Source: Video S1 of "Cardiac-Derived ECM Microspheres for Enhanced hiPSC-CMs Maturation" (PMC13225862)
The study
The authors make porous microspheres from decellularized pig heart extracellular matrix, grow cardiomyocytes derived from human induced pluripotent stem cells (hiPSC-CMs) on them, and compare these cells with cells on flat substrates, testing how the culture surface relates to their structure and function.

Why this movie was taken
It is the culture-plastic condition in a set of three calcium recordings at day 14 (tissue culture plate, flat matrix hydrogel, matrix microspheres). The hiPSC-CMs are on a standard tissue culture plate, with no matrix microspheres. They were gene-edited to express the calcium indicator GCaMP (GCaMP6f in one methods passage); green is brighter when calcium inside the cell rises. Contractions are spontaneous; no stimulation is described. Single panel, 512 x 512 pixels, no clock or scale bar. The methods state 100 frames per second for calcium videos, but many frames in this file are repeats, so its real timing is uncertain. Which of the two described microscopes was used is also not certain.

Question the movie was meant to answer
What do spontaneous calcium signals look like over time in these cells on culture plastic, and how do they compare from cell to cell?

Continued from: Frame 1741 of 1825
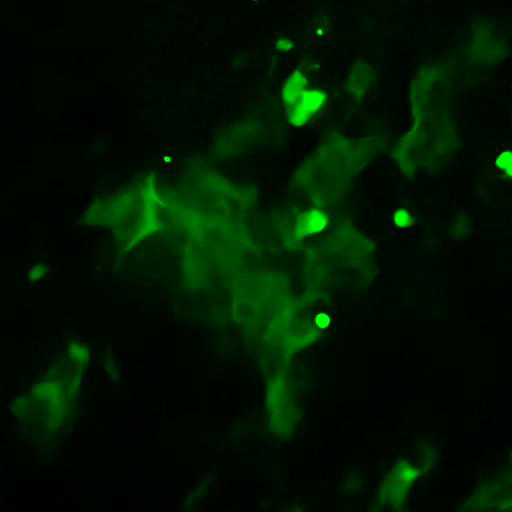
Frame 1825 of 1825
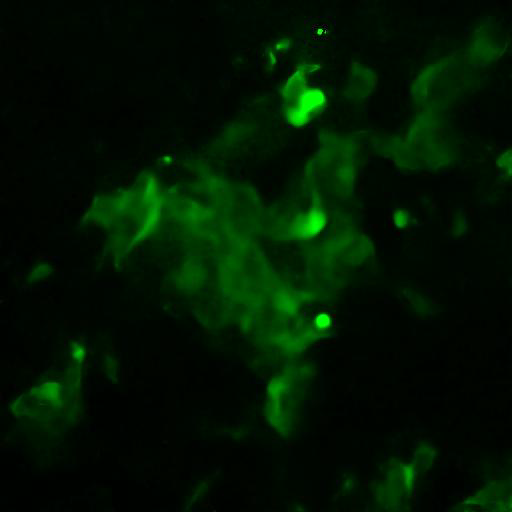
The sheet fired one more full shared transient and then rested to the end of the recording. GCaMP rose by frame 1757, was intense throughout the sheet at 1761, had mostly fallen by 1769 and was at rest by 1781. This is about 77 frames after the previous beat, and the pulse is as bright as the first, so calcium release shows no sign of running down. The lower-left island and upper-right cluster lit up with it. At 1757 the cluster was less than half-way up while the sheet was four-fifths up, again following it.

Outside the sheet, timing still differs. The lower-right island fired at 1749, before the sheet. The inner small cell pulsed at about 1773 and 1813, its outer neighbour at 1773, and the far-edge cell had already dimmed by 1753.

Overall, these cells on plastic combine a core that fires together, probably through gap junctions, with separate pacemakers and a few persistently bright cells. In well-sampled beats the upper-right cluster lights up after the sheet, but the site that starts each beat, the beat rate in seconds and contraction remain unresolved.

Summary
The core of this culture behaves as one electrically active tissue, while several cells around it keep their own rhythms. The central sheet fired 22 full calcium transients of similar brightness (for example frames 41, 549, 1125, 1349 and 1761). They came about 71–97 frames apart (mean 82), without strict long-short alternation. Each rose within about 4–5 frames and took about 14 frames to fall to a tenth of its height. This fits abrupt sarcoplasmic reticulum release followed by slower removal through SERCA and the sodium-calcium exchanger.

The lower-left island and most of the upper-right cluster joined all 22 beats, so gap-junction coupling is probable; in other work, strengthening connexin-43 junctions synchronizes such cells (PMC13271624). When the rise is caught early, the sheet is part-way up while the cluster is still at rest (305, 621), so activity probably spreads from the sheet to the cluster.

The small cell beside the sheet fired about 46 times, roughly every 40 frames, and a rarer outer neighbour fired seven times. The lower-right island fired about 32 times, the far-edge cell seven times with pulses of about 24 frames, and a few rounded cells stayed bright without pulses. The sheet's resting level did not change.

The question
The movie answers this partly. It clearly shows repeated, brief spontaneous transients that differ between cells. The sheet fires as a unit with the lower-left island and the upper-right cluster, except the cluster's outermost cell, which often fires alone (289, 1461). The small cell and the lower-right island coincide with the sheet's beats no more often than chance would give, and the far-edge cell stays bright longer (1353–1373, 1721–1741). Activity on plastic is therefore locally synchronized, but not across the whole field.

Beat rate in seconds remains unresolved. At the stated 100 frames per second a sheet transient would last only about 0.18 s, well below the 0.5–0.8 s to 90% decay measured with a dye in other hiPSC-CMs (PMC6078349), so the nominal rate may not apply to this file. True calcium amplitude is limited by saturation, and no contraction could be measured. In the companion recordings, cells on the flat matrix hydrogel also fire in shared beats, whereas different microspheres show several separate rhythms, but differing layouts and uncertain timing prevent a fair comparison.

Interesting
1. The small cell stayed near two pulses per sheet beat from about 227 to 627, slipped by about 706 and later realigned approximately. Over the whole movie its phase is no more locked to the sheet than shuffled pulse trains, so two similar independent rhythms are the simpler reading. Confidence: high for near two-to-one, low for coupling. Test: pace the sheet with and without a gap-junction blocker.

2. The upper-right cluster follows the sheet by about one frame on average (up to about 2.6) across an apparently dark gap, and a fine process lights up toward the lower-left island during the rise (1033, 1601). Thin cell processes or cells with little indicator could carry the signal. Confidence: high for the order, moderate for the route. Test: faster imaging, stains for membranes, connexin 43 and fibroblasts, then cutting the suspected bridge.

3. The small cell's pulses last about 17 frames at half height, against about 9 for the cluster, despite firing faster, and the far-edge cell's last about 24. Slower calcium removal or a longer action potential is possible, though saturation broadens bright pulses. Confidence: high for the duration, low for the cause. Test: ratiometric calcium imaging with voltage recording, plus caffeine to measure calcium stores and removal.

